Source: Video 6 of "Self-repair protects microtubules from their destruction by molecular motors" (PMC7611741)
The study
The authors use purified proteins in vitro, with no cells, to test how molecular motors (kinesins and dynein) and the microtubules they act on affect each other.

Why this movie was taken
It is part of the motility assays with cytoplasmic dynein purified from budding yeast (Saccharomyces cerevisiae), fluorescently labelled and used at 50 pM, a concentration chosen so that motors are present as single dimeric molecules. Microtubules are grown from seeds fixed on a micropattern; the GDP-tubulin shaft and its stabilising GMPCPP cap are not attached to the surface. ATP is supplied in this assay. In the matching figure, dynein is magenta and the microtubule green; the frames supplied show a single panel with magenta signal only. Seeds and caps are also drawn magenta in the paper's schematic, so whether every magenta object is dynein is uncertain. TIRF microscopy, one image every 3 s; the printed clock runs from 0 to 177 s (the legend says 2 minutes). Scale bar 10 µm.

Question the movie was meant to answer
How do individual labelled dyneins behave on a capped microtubule over time?

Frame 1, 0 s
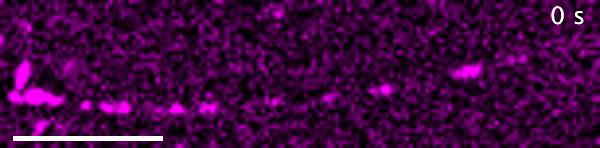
This is a reconstituted transport track: dynamic tubulin polymerised from an anchored, stable seed into a GDP-tubulin shaft, with a GMPCPP cap protecting the far end from depolymerising. Yeast cytoplasmic dynein binds this lattice through the small domain at the tip of each stalk, and ATP hydrolysis in its AAA+ rings drives stepping toward the minus end. In other in vitro work this dimer walks processively without dynactin, at roughly 0.1 µm/s, so each 3 s interval should bring a displacement of a few tenths of a micrometre. The experiment asks how single motors bind, walk, pause and detach on a shaft held only at its seed, and whether that shaft survives their traffic.

At the start, dyneins probably already occupy the track: discrete spots of unequal brightness lie along one gently curved path about 30 µm long, although the microtubule itself is not shown. The dense cluster at one end is probably the seed region, perhaps with accumulated motors, which would make walking toward it minus-end-directed. The elongated bright signal far along the shaft could be several dyneins close together, or labelled cap tubulin. Dim spots may be single motors or shaft lifted out of the TIRF field. One frame cannot show which are moving.

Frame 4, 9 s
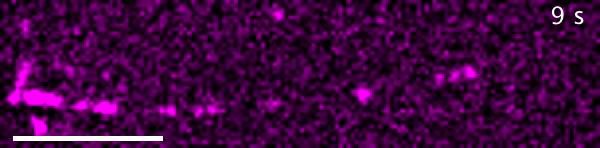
Dyneins are now stepping along the shaft toward the dense cluster, which supports that cluster marking the seed and minus-end side. The spot midway along the distal half moves about 1.5 µm in 9 s, roughly 0.15 µm/s, and follows the gentle curve of the track. The bright group nearer the seed covers only about 0.7 µm, and the next spot out about 0.4 µm. A spot away from the track stays put, so stage drift cannot explain this. Unequal speeds are expected of single yeast dyneins, whose two motor domains step irregularly with variable step sizes, and some may pause.

The elongated distal signal breaks into separate spots, two lying closer to the seed while one remains. That favours several dyneins fanning out, although labelled cap tubulin could still contribute. Fainter distal spots fade, perhaps by detachment, bleaching or the free shaft rising out of the TIRF field. The dense cluster stays bright, with no clear gain from arriving motors yet.

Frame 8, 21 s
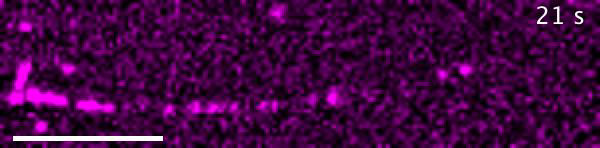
One dynein, or a small group, makes a sustained run toward the presumed seed side. The bright mid-shaft spot advances about 2 µm in 12 s, roughly 0.16 µm/s, matching its earlier speed. A second spot separates about 1 µm behind it at 15 s, stays almost in place and dims while the leader walks away, so it is about 2 µm behind by 21 s. Two motors stepping independently explain this: one kept walking, the other was left behind.

The inner spot of the distal pair also advances, about 0.8 µm in 12 s or 0.06 µm/s, while its outer neighbour gains only 0.2 to 0.3 µm. The inner spot is therefore very likely a slowly walking dynein; a paused motor or labelled cap tubulin remains possible for the outer one. In the seed-side half, one spot shifts by about 0.2 µm and another does not move. The lattice thus carries walking, slow and apparently paused motors. The outer signal's persistence gives no sign that the shaft has shortened.

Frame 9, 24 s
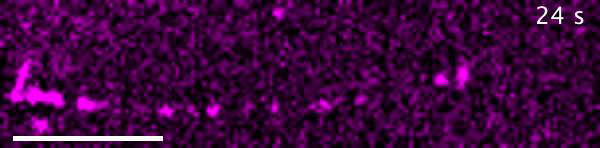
The free part of the shaft swings sideways while dyneins stay bound to it. Both distal spots shift by about 0.3 to 0.4 µm across the track, and the outer one smears in that direction, while a spot off the track barely moves. Thermal bending of a filament anchored only at its seed explains this best, and the pair's shared movement suggests that both sit on the same shaft. Along the track they advance only about 0.1 to 0.2 µm, which continues the slow walk of the inner spot; the outer one could still be paused dynein or labelled cap tubulin.

The mid-shaft walker probably continues toward the seed side, about 0.6 µm in 3 s, but it dims and spreads, so this speed is rough. The row of spots ahead of it thins to one clear spot; dyneins may have detached, bleached or left the TIRF field, and one interval cannot separate these. A faint spot more than 2 µm behind the walker lies close to where the trailing motor was left, so it is probably that motor and not a new landing.

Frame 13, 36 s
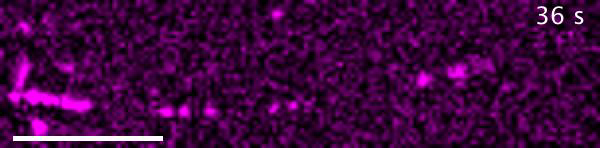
Dynein traffic now reaches the seed side. The bright group next to the dense cluster hardly moves at first, then its leading edge advances about 1.2 µm in 9 s and closes the gap. Several dyneins are probably moving close together there. Whether they will pause, pile up or detach at the seed cannot be read yet.

Farther out, the mid-shaft walker continues at about 0.17 µm/s and closes on a dynein that has stayed in place throughout, from about 3.3 to 1.3 µm. Walking and paused motors thus share the lattice, and whether the paused one acts as an obstacle should show soon.

The inner spot of the distal pair speeds up slightly and advances by about 1.2 µm, near 0.1 µm/s, while its neighbour shifts only 0.2 to 0.4 µm. Their separation keeps growing, which bending alone would not produce, so the inner spot is a walking dynein and not cap tubulin. The outer one remains ambiguous.

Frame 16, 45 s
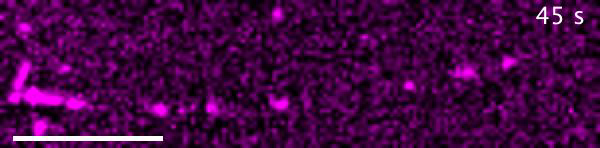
A dynein probably lands on the outer shaft and starts walking. A spot appears about 4 µm beyond the outer distal spot, persists, and moves roughly 0.7 µm toward the seed in 6 s, about 0.12 µm/s. Arrival from solution is likely, though a motor rising into the TIRF field would look alike. Usable lattice therefore extends past the outer distal spot, so that spot does not mark the extreme tip. It makes no net advance, consistent with a paused dynein or the inner part of a labelled cap.

The inner distal dynein advances almost 1 µm. It nearly vanishes at 39 s but reappears on course, so brief dimming need not mean detachment.

Mid-shaft, the walker reaches the paused dynein and their signals merge without emerging on the seed side. Blocking or slow passing are both possible. Near the seed, the arriving group contracts only slightly toward the dense cluster, suggesting that motors slow or stall there.

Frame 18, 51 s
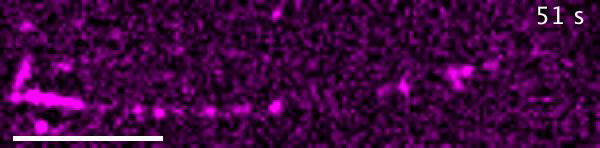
A dynein appears to walk out of a bright, stationary spot in the seed-side half. That spot holds its place while a fainter one separates ahead of it, reaching about 1.5 µm toward the seed by 51 s. The bright spot therefore probably held more than one motor, one walking off while another stayed paused.

The recently landed outer dynein advances about 1.1 µm in 6 s, near 0.19 µm/s, while dimming. The inner distal walker slows to roughly 0.3 µm over the interval, consistent with intermittent stepping. The outer distal signal splits, with one part nearly 1 µm off the track. Its neighbours stay aligned, so simple bending fits poorly; a nearby surface-bound motor is possible.

At the mid-shaft encounter, faint signal appears about 2 µm ahead of the merged spot. Passing is possible, but so is a new landing. Beside the seed, the arriving group joins the dense signal while its outer edge barely moves, supporting slow or stalled motors there.

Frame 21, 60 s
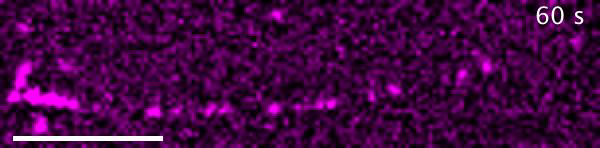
A dynein walks on ahead of the mid-shaft encounter, but simple passing is not the best reading. The signal about 2 µm ahead persists and moves about 1.3 µm toward the seed in 9 s, near 0.14 µm/s, while the spot behind it hardly shifts. That spot, however, stays nearly twice as bright as before the walker reached it, so the arriving motor probably stopped and stayed there. The one moving ahead could then be a new landing, or the former occupant set walking as the newcomer took its place. It now nears a second stationary spot nearer the seed. The motor that left the bright seed-side spot dims almost to background by 60 s, so whether it is still bound is open.

The recently landed outer dynein brightens but slows to roughly 0.3 µm in 9 s, stopping about 1.6 µm behind the outer distal spot. Intermittent pausing fits better than blocking at that distance. The off-track signal beside that spot disappears, so it was transient. From 57 to 60 s the three distal spots shift sideways together, consistent with a single bending shaft. Spots newly visible mid-shaft at 60 s may be landings. The seed-side signal barely changes.

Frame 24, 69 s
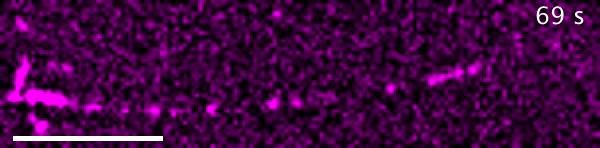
Dyneins keep loading onto the outer shaft. A new spot about 6 µm beyond the landed motor lies on the line of the track and advances roughly 1.1 µm in 6 s before fading, so usable lattice probably extends at least that far. The landed motor resumes walking, about 0.9 µm in 9 s, and closes to about 1 µm behind the outer distal spot. A bright streak then appears ahead of that spot, reaching nearly 2 µm toward the seed within 3 s. That is too fast for stepping from it; a faint spot already lay about 1.2 µm ahead at 60 to 66 s, so the streak may be that dynein brightening, a new landing, or both.

The inner distal walker nearly pauses, covering about 0.3 µm. The motor that walked ahead of the mid-shaft encounter reaches the next stationary spot and does not clearly emerge, so whether it is blocked or lost is open. Nearer the seed, a spot approaches the cluster at about 0.2 µm/s; its position fits the motor that left the bright seed-side spot and had dimmed, so that one probably never detached. The seed-side signal retracts slightly at its outer edge, with no clear gain.

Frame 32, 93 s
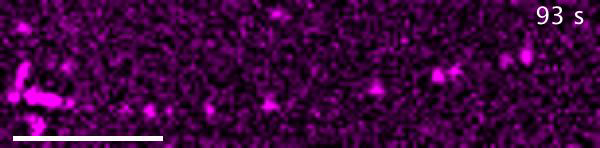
Two dyneins now appear to walk in succession along the outermost lattice. One, probably the motor that was fading at 69 s, covers about 3 µm by 93 s. Another becomes distinct at about 81 s and follows, covering about 1.7 µm in 12 s. Both average near 0.14 µm/s despite flicker, so shaft about 35 µm from the seed still supports transport.

The earlier-landed outer motor merges with the outer distal signal by about 78 s. The brightest point keeps moving at roughly 0.1 µm/s and reaches the signal ahead by about 93 s, while a spot remains near the meeting place. It may have passed the slow motor, although handover or changing brightness would look alike. The inner distal walker creeps only 0.9 µm in 24 s.

The three main spots from mid-shaft to the seed side shift by 0.3 µm at most, suggesting long-lived binding with little stepping. A motor separates from the bright one nearest the seed at 87 s and leads it by about 1.7 µm at 93 s. The motor seen approaching the cluster reaches its edge at about 72 s, and faint signal lingers just outside, consistent with slowing near the presumed seed.

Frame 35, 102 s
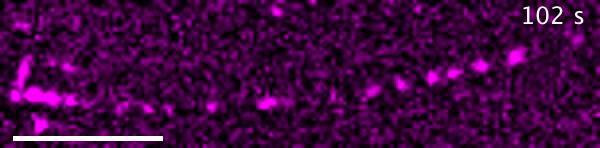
Transport along the outer shaft continues, but the two dyneins walking in succession now separate because they step at different rates. The leader covers about 1.7 µm in 9 s, near 0.19 µm/s, while the follower covers about 0.6 µm and almost stops by 102 s. Their gap widens from about 1.3 to 2.4 µm, which favours independent motors and an intrinsic pause in the follower, since the leader is too far ahead to block it.

Another dynein becomes visible at 96 s, about 1.4 µm ahead of the crowded outer distal signal, and walks about 1 µm in 6 s. It probably landed there. Emergence from the crowd would need about 0.5 µm/s unless the motor had already left unseen. It is closing on the inner distal walker, which advances only about 0.2 µm.

A faint spot in line with the shaft, 4 µm beyond the follower, may be a fresh landing but appears only at 102 s. Motors nearer the seed barely move, and the seed-side signal shows no clear gain.

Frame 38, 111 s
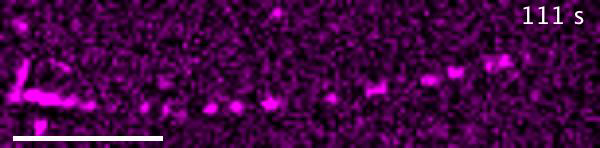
Dyneins can leave paused neighbours and walk on. By 105 s, signal spreads ahead of the bright mid-shaft spot. It then separates and lies about 2.3 µm closer to the seed at 111 s, moving at roughly 0.12 to 0.18 µm/s while the original spot stays put. That spot had been about twice as bright since a walker joined it at 42 to 45 s, so it probably held several motors and one walked off, although passing or a fresh landing would look similar.

On the outer shaft, the leader advances about 0.6 µm and merges with the crowded signal by 108 s, without visibly emerging. The follower's signal splits by 111 s, one part 1.1 µm ahead, so it may be more than one dynein. The motor approaching the inner distal walker fades at 105 s, but that walker's signal extends about 0.9 µm backwards at 111 s, just where the motor would be at its earlier 0.15 µm/s, so it probably only dimmed and has arrived. The faint outermost spot disappears, so a landing there is unsupported.

Near the seed, a new spot extends the cluster's outer edge by about 1 µm. The faint dynein approaching from behind is still visible about 1.5 µm farther out, so it did not cause this; a landing, or a motor already bound there brightening, fits better.

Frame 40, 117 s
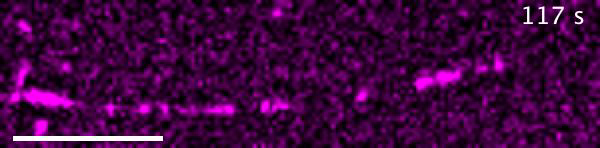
A dynein now runs from the inner distal site. The signal there advances about 1 µm in 6 s, near 0.17 µm/s, while contracting from an elongated patch, which held the creeping motor and a probable newcomer behind it, to one compact spot. Nothing stays behind. Either the creeping dynein resumed walking and the newcomer is lost or overlapped, or the newcomer kept its speed, passed, and the creeping one detached or bleached. The runner's pace matches the newcomer's, so a reversible pause is possible but not shown.

Mid-shaft, the dynein that left its paused neighbours advances about 0.5 µm by 114 s, then barely moves. A streak joins it to the stationary spot ahead by 117 s, consistent with crowding, although its slowing before clear contact also fits an intrinsic pause. Signal reappears beside the paused spot it left, too far from the faint spot behind for normal stepping, so a landing or several motors there is likelier.

Farther out, the two trailing spots advance only 0.4 µm together, and the crowded group stays nearly fixed.

The extension beside the seed is gone by 114 s, so binding there was brief or the signal dimmed.

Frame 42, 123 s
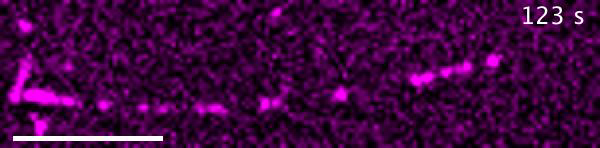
The runner from the inner distal site is now in a sustained run, advancing about 0.7 µm in each 3 s interval, roughly 0.24 µm/s and the fastest stretch there so far. Whether it is the motor that crept there for tens of seconds or the newcomer that reached it is still unresolved; the lattice itself clearly supports full-speed walking ahead of the place where the creeping occurred. With no other bright spot within several micrometres ahead, its track appears clear.

Behind it, the crowded group spreads into about four spots in line, supporting several dyneins there. Its front gains only about 0.3 µm. The faint spot that had been closing from behind probably joins the group's outer edge, about 1 µm in 6 s, while its outer neighbour barely moves.

Mid-shaft, the dynein that had slowed at the streak moves about 0.7 µm seedward, so its stop was temporary, and it now lies within about half a micrometre of the stationary spot ahead. The paused pair behind stays put.

The dense cluster shows two fixed, rod-like signals meeting at an angle. This suits labelled seeds as well as stalled motors, which weakens my pile-up reading.

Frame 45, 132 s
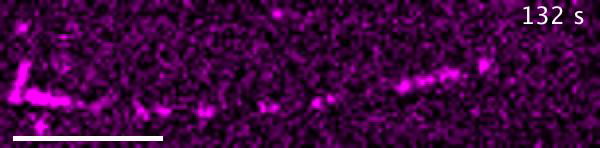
The crowded outer dyneins are loosening because individual motors step at different rates. The leading one advances about 1 µm in 9 s, near 0.11 µm/s, while the spot just behind hardly moves, so their gap grows from about 0.6 µm to over 1 µm. The rear member of the group also gains about 1 µm and closes on the slow ones ahead, and the outermost dynein follows by about 0.6 µm. These unequal shifts along the track rule out simple bending and make labelled cap tubulin an unlikely source for the moving spots.

Mid-shaft, the dynein that left the paused pair reaches the stationary spot and merges with it at 126 to 129 s. By 132 s signal emerges about 0.5 µm on the seed side while the stationary spot remains, so the motor probably passed, though handover to one already there is not excluded.

The runner from the inner distal site continues at 0.15 to 0.2 µm/s. A second spot about 0.9 µm behind it at 132 s coincides with a faint spot seen at the same place since early in the movie, so it is more likely that fixed signal than a partner. The paused mid-shaft pair stays fixed. Beside the seed, the spot nearest the cluster moves about 0.5 µm closer and dims.

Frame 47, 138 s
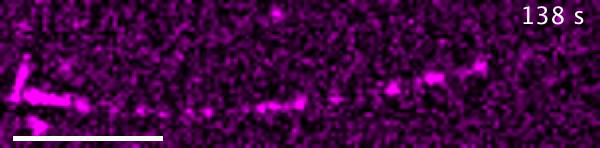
A dynein can apparently get past a motor, or other signal, that stays fixed on the same shaft. The one that emerged on the seed side of the stationary spot at 132 s moves steadily away, about 0.8 µm in 6 s or 0.13 µm/s, the pace it had on the far side, while the stationary spot keeps its place and roughly its usual brightness. Handover at the contact would look similar.

Traffic also converges on the long-paused mid-shaft pair. The runner advances about 1.1 µm in 6 s, near 0.18 µm/s, and its gap to the pair shrinks from about 2.8 to 1.8 µm. Faint signal bridges this gap at 138 s, too brief to tell a landing from blur. The faint spot farther back stays at its fixed place.

The outer group keeps loosening. Its front dynein walks at about 0.12 µm/s, while the signal behind it gathers into a compact spot, as if a rear motor had caught slower ones and some ahead had dimmed or detached. The outermost spot gains only about 0.2 µm.

Beside the seed, the faint signal of 132 s is followed by a bright spot about 0.7 µm closer to the cluster, still there at 138 s, consistent with a dynein arriving and slowing.

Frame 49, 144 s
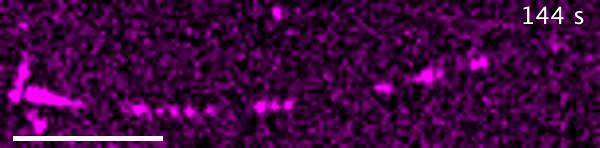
The runner slows as it nears the long-paused mid-shaft pair. It advances about 0.75 µm in 6 s, near 0.12 µm/s, cutting its gap to the nearer member from about 1.8 to 0.9 µm, while the pair holds its place. The bridging signal of 138 s disappears at once, so blur or brief binding is likelier than a lasting landing.

Between the pair and the seed, the dynein that got past the stationary spot walks on, about 1 µm at 0.16 µm/s, and is now over 2 µm beyond it. By 144 s five spots line this stretch, so another may have landed, although earlier dimming could hide motors already bound.

Farther out, the front motor keeps about 0.1 µm/s. The group behind advances about 0.5 µm and elongates seedward, suggesting unequally stepping dyneins, while the next signal out stays nearly fixed. Beyond all of these, about 35 µm from the seed, a faint spot in line with the shaft appears at 141 s and holds its place at 144 s, possibly a new landing. Beside the seed, the recent arrival dims but signal returns there, so detachment is not established.

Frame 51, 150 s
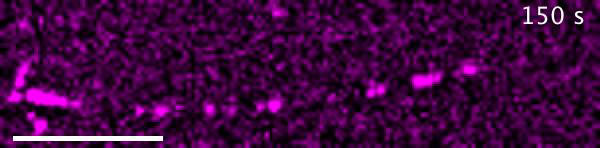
The runner reaches the nearer member of the long-paused mid-shaft pair. It covers about 0.6 to 0.7 µm in 3 s, so its slowing before contact was temporary. By 147 s the two signals merge into one brighter spot that gains only a few tenths of a micrometre more by 150 s. Stalling against a bound motor is possible, but an intrinsic pause would look similar so early; the farther member dims in place.

Nearer the seed, the dynein that got past a stationary spot at about 130 s now reaches another slow motor about 3 µm farther on, and the two become one bright signal. Another spot just behind vanishes, through detachment, bleaching or dimming, since joining them would need over 0.5 µm/s.

On the outer shaft, the front signal advances and resolves into two spots about 0.6 µm apart, so it probably holds two dyneins. The group behind hardly advances, while the outer motor behind it moves about 0.6 µm, then stops. Sideways shifts shared by these last two signals suggest continued shaft bending. The faint spot about 35 µm out is still there at 147 s, without advancing.

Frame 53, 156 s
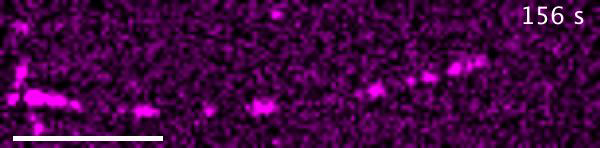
The runner's stall at the long-paused mid-shaft pair was brief. The brightest part of the merged signal moves about 0.7 to 1 µm toward the seed in 6 s and joins the farther member as one patch roughly 1.5 µm long. Its rear edge gains only about 0.3 µm, so one dynein has probably stayed put while another passed it. The nearer paused motor could equally have started walking.

The front outer signal continues to separate. Its leading dynein walks about 0.9 µm, near 0.15 µm/s, and dims, while its partner covers about 0.3 µm. This supports two independent motors. The group behind resolves into two spots about 1.2 µm apart without clear net advance. Ahead of the outer motor behind that group, faint signal becomes a bright spot at 153 to 156 s, from either a landing or an already bound motor brightening; an off-track projection there at 153 s is transient.

Nearer the seed, the dynein that joined a slow motor at 150 s keeps advancing at 0.13 to 0.17 µm/s and closes on the next slow spot, so that contact did not hold it for long. The seed region shows no clear gain.

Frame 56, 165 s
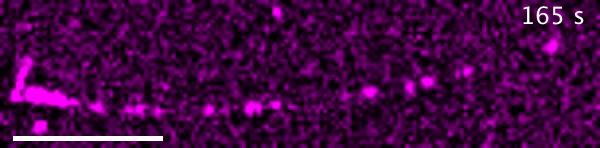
Dynein is bound on the outermost shaft. A spot about 35 µm from the seed, in line with the track, faint at the same place from 141 to 150 s and again from 156 s, is bright by 165 s. It gains at most about 0.4 µm, so it is more likely a motor that landed earlier and stayed than a fresh arrival; a second landing or a rise into the TIRF field could explain the brightening. Lattice this far out argues against shortening of the shaft.

Near the seed, a dynein walks about 1.6 µm in 9 s, near 0.18 µm/s, to within about 1 µm of the cluster. Behind it, the long-running walker merges with the second slow spot by 159 s and leads it by about 0.7 µm at 165 s, while both slow spots it has met remain nearly stationary. It has probably now got past three bound signals in turn.

The merged mid-shaft patch resolves into two spots about 1.5 µm apart. The leading one gains only a few tenths of a micrometre, so whichever motor got past is now slow. The front outer dynein keeps separating from its partner, at about 0.1 versus 0.04 µm/s, while the pair behind stays nearly paused. The spot that brightened ahead of the next motor out fades from 159 s.

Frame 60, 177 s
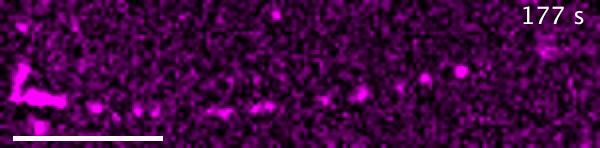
Dynein transport continues along the whole shaft to the end of the movie. The long-running walker leaves the slow spot next to the seed, holds about 0.18 µm/s for 1.6 µm in 9 s and ends about 2 µm short of the cluster. Read as one motor, it has come from the bright mid-shaft spot since about 105 s, some 10 µm at a nearly constant 0.14 µm/s, with three bound signals left in place behind it. The dynein ahead of it reaches the cluster's edge by about 168 s. That edge stays extended, then retracts by 177 s, so lasting accumulation at the presumed seed remains unsupported.

Mid-shaft, the leading bright spot proves to have held at least two dyneins: one walks almost 2 µm in 12 s and joins the next stationary spot, while another stays behind. Its slow phase was brief, if this is the runner that had caught the pair.

Farther out, the front dynein keeps about 0.12 µm/s while its partner lags, and the inner member of the pair behind resumes slow walking. The outermost motor gains only about 0.4 µm, then fades, by detachment, bleaching or leaving the TIRF field. It was bound over 30 µm out until the last frames, so there is no sign that the shaft shortened under this traffic.

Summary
This reconstituted track is presumably a GDP-tubulin shaft anchored at its seed, along which ATP-driven yeast dyneins step toward the minus end. From 0 s, dyneins lie along one curved path. By 9 s some walk toward the dense cluster, the presumed seed, and all clear runs go that way, mostly at 0.1 to 0.2 µm/s. Other signals creep seedward at about 0.01 to 0.03 µm/s, and a few stay fixed. A walker reaches a paused mid-shaft dynein by 45 s and probably stays, because the spot is nearly twice as bright afterwards. Between 69 and 102 s, dyneins appear on the outer shaft and walk in succession at unequal speeds. From about 105 s one dynein leaves the mid-shaft spot and probably covers some 10 µm by 177 s at a steady 0.14 µm/s, merging with and leaving three bound signals. Another run starts from the inner distal site at 117 s and reaches the mid-shaft pair by about 150 s. The outer group loosens from 123 s as its members step independently. Traffic continues to 177 s, without clear lasting build-up at the seed. Bound signal over 30 µm out in the final frames gives no sign of shortening.

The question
Individual dyneins behave unequally: some walk processively seedward for 10 µm, some creep for the whole movie, some hold still, and motors leave neighbours that stay bound. The movie answers this largely. Directed walking is clear at 0 to 36 s, 108 to 126 s and 132 to 147 s; independent stepping shows at 123 to 132 s. Pausing and resuming by one motor is less certain: the inner distal dynein slows from about 0.1 to 0.03 µm/s, but a newcomer reaches it just before the fast run of 117 s, so either could be the runner. Landing, passing and detachment remain inferences, because spots flicker, merge and may hold several motors, and images are 3 s apart. The microtubule is not shown, so seed, cap and polarity are assumed; in a companion recording of the same assay that shows the microtubule, dyneins walk away from the cap. There the shaft breaks only at about 350 s, so survival for 177 s here says little. Without a motor-free or no-ATP comparison, neither movie alone shows that walking damages the shaft.

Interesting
First, signal persists at the same place, about 12 µm from the far end of the cluster, to the end of the movie, while neighbours creep past 2 µm. This could be an inactive motor, a surface contact or a lattice defect that holds motors. I am sure of the persistence, unsure of the cause. Bleaching that site and watching whether new motors stop there, with labelled tubulin to reveal repair sites, would separate these.

Second, one walker keeps its speed through that fixed spot (126 to 132 s) and two slow ones (147 to 165 s). This suggests sidestepping between protofilaments, and in other work single yeast dyneins keep walking among quantum-dot obstacles (PMC6783262), but handover to a motor already there fits too. At 45 s another walker apparently stopped instead, so contact has more than one outcome. Confidence is moderate; sparse two-colour dynein and faster imaging would test it.

Third, motors arrive at the presumed seed without clear lasting accumulation, so arrival may be balanced by detachment. Confidence is low because the cluster is bright and partly saturated, possibly with seed label; in the companion recording, signal at the seed end outlasts the microtubule. Differently coloured seeds and dwell times at the minus end would test this.

